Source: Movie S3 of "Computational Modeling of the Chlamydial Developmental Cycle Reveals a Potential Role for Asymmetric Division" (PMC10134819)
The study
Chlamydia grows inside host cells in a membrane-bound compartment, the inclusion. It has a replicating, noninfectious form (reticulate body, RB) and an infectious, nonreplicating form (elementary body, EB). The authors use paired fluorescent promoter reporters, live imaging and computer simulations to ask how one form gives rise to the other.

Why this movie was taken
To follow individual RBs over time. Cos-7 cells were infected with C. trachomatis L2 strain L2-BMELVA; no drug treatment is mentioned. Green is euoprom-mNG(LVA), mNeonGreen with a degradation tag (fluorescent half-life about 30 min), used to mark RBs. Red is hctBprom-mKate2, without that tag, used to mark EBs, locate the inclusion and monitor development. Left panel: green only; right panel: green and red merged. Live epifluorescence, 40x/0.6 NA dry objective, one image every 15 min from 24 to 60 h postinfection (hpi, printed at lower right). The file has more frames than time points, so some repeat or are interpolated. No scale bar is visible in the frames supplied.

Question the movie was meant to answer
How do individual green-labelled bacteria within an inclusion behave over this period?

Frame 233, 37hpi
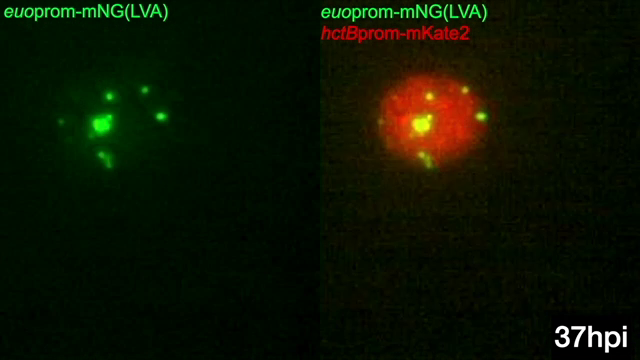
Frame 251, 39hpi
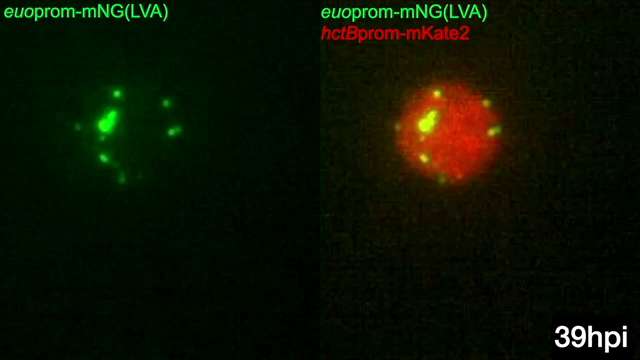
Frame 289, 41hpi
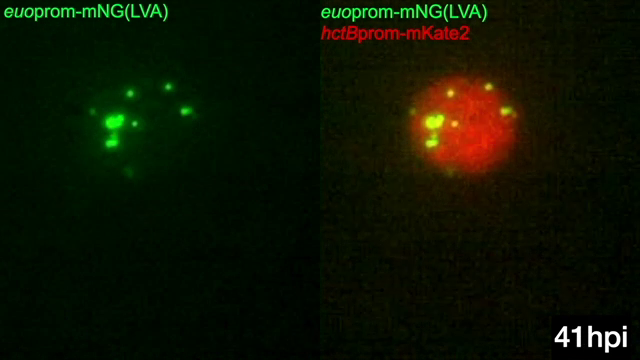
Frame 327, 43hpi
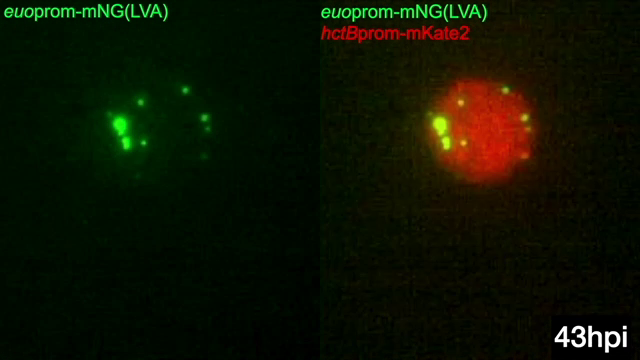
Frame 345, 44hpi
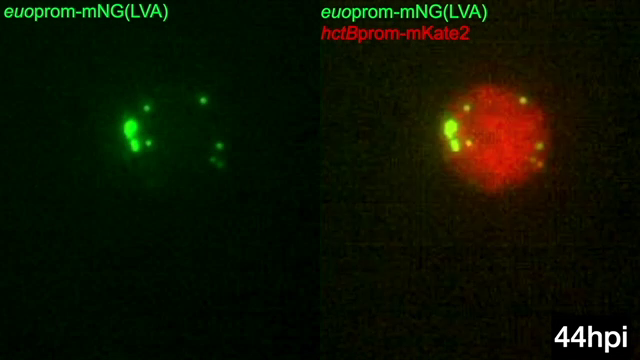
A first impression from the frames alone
One RB keeps euo on for at least 14 h, perhaps 21 h, without visibly growing, dividing or leaving progeny. Seen: after leaving the cluster the cell stays one small focus of similar size beside the cluster until about 53 hpi. A focus in a matching place continues to 60 hpi, but it nearly overlaps the dim upper RBs at 54-55 hpi, so identity after that is probable only. Established: the reporter must be resynthesised over this span, and L2 RBs can double in about 1.8 h. Inference: either the cell divides repeatedly and every sister quickly loses euo, as strict asymmetric production predicts, or it is a nondividing RB with euo still on. The second state would look like a self-renewing RB in this assay but contribute nothing, so persistence alone cannot stand for stem-like behaviour.

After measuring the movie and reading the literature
A lone Chlamydia stays lit without visible division
One bacterium with its growth-stage reporter switched on can be followed as a single small dot for 14 hours, and probably 20, with no visible splitting, but the paper already tracks this dot and the images are too coarse to tell a resting cell from one that keeps dividing into small or close daughters.

Whether this bacterium divides cannot be tested in this movie; what follows is what can be said.

The euo reporter fades within about half an hour, so an RB that stays green must keep making it. The first reader picked out one small focus that leaves the bright cluster near 39 hpi. It is real: present at 83 of 83 time points from 39.0 to 59.5 hpi, with steady width, a round outline and contrast falling by about a third. Identity is clear for 14 h. At 54-55 hpi a dimmer, fading RB passes close by, but the two stay distinguishable, so 20 h is likely. Earlier history inside the cluster is unresolved.

Persistence is not universal here. Of three isolated RBs followed from 39 hpi, two stay lit (this one and 3a) and one fades strongly. A fourth, followed from 50 hpi, swells, so growth would have been noticed. In Movie S4, hctA foci last at most 1.5 h.

No split was seen: elongation above 1.25 in 0 of 83 frames, no brightness rhythm, while a touching pair reached 1.3-1.9. This argues against division every 2 h into equal daughters 1 um apart. It does not exclude closer daughters, small buds, or division every 4-8 h; their predictions overlap with no division in simulations on clean and real backgrounds. Late RBs of about 0.67 um are reported (PMC5752669), so the blind spot is realistic. Two results are awkward: the focus is slightly more elongated than a clean non-dividing simulation, yet rounder than one placed in the real background. Neither settles the matter.

The source paper already follows what I judge to be this cell, as 5b in Fig. 4A, and reads persistence as strongly suggesting stem-like RBs. The reader's caution is sound and follows from the paper's own data: euo-positive numbers do not fall on average for 10 h when division is blocked. Persistence argues against conversion of an RB into another form, but does not show that the RB makes progeny; that rests on population experiments. Fewer dividing RBs late in infection and flat red after 41 hpi leave room for a slow or resting RB. The red evidence is weak, and the paper reports linear rises in other inclusions.

Verdict: observation confirmed for one cell; interpretation partly supported, as a caution only. A division-ring or DNA-synthesis label on isolated late RBs would decide it.

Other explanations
What the cell is really doing:
1. Repeated asymmetric division with small, close or fast-darkening sisters (about 50%). For: the paper's model with a doubling time near 2 h, population drug experiments, blind spot in checks. Against: no companion, elongation or rhythm; the authors say forming daughters look alike in size and euo signal, the version this movie argues against best.
2. Division slowed (every 4 h or longer) or stopped, euo still on (about 40%, of which fully stopped perhaps 15%). For: steady round focus; proportionally fewer dividing RBs after 32 hpi; total red flat or slightly falling after about 41 hpi; euo stays on in drug-blocked RBs. Against: red is confounded by focus, bleaching and display scaling; the paper reports hctB signal rising linearly across many inclusions.
3. Identity swap with the upper RB at 54-55 hpi (about 5%). Against: four-fold brightness difference, separate detections. It would shorten the span to 14 h, not remove it.
4. Several cells in one spot (about 5%). Against: stable width and roundness.
5. Interpolation, focus or compression artefact (under 2%). Against: present in every distinct image.

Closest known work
Nearest: PMC10134819, the source (passages read): the same focus tracked, and the same strain keeps euo on when division is blocked. Left over: a per-cell check for visible division and its detection limit; no new biology.
PMC7567582 (passages read): stable euo reporter keeps rising under penicillin, and asymmetric RB division is proposed; whole inclusions, not single cells.
PMC5752669 (passages read): RBs shrink to 0.67 um by 32 hpi and proportionally fewer are dividing later; fixed cells.
PMC11423577 (passages read): Euo overexpression gives cells that stop replicating their chromosome but keep division rings; forced expression.
PMC8699169 (passages read): smaller peptidoglycan objects in larger inclusions; no euo tracking.
PMC2769264 (abstract in search only): enlarged surviving RBs under penicillin by time lapse.

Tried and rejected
Automatic tracking: one linker jumped to the bright cluster, another lost the focus midway; replaced by eye-placed positions with snapping. Integrated Gaussian flux was too noisy (CV 0.18-0.38), so blob contrast was used. Sawtooth injection (40 of 40 detected) assumes the sister leaves the focus at once and overstates power; replaced by image-level simulations. The real-background simulation gives more false elongation than the real focus shows, so only its relative ordering is used. Red signal as a progeny readout was rejected because scaling is unknown. Dim fading foci near the right-hand RBs at 49-53 hpi could be daughters, but their origin was not established.

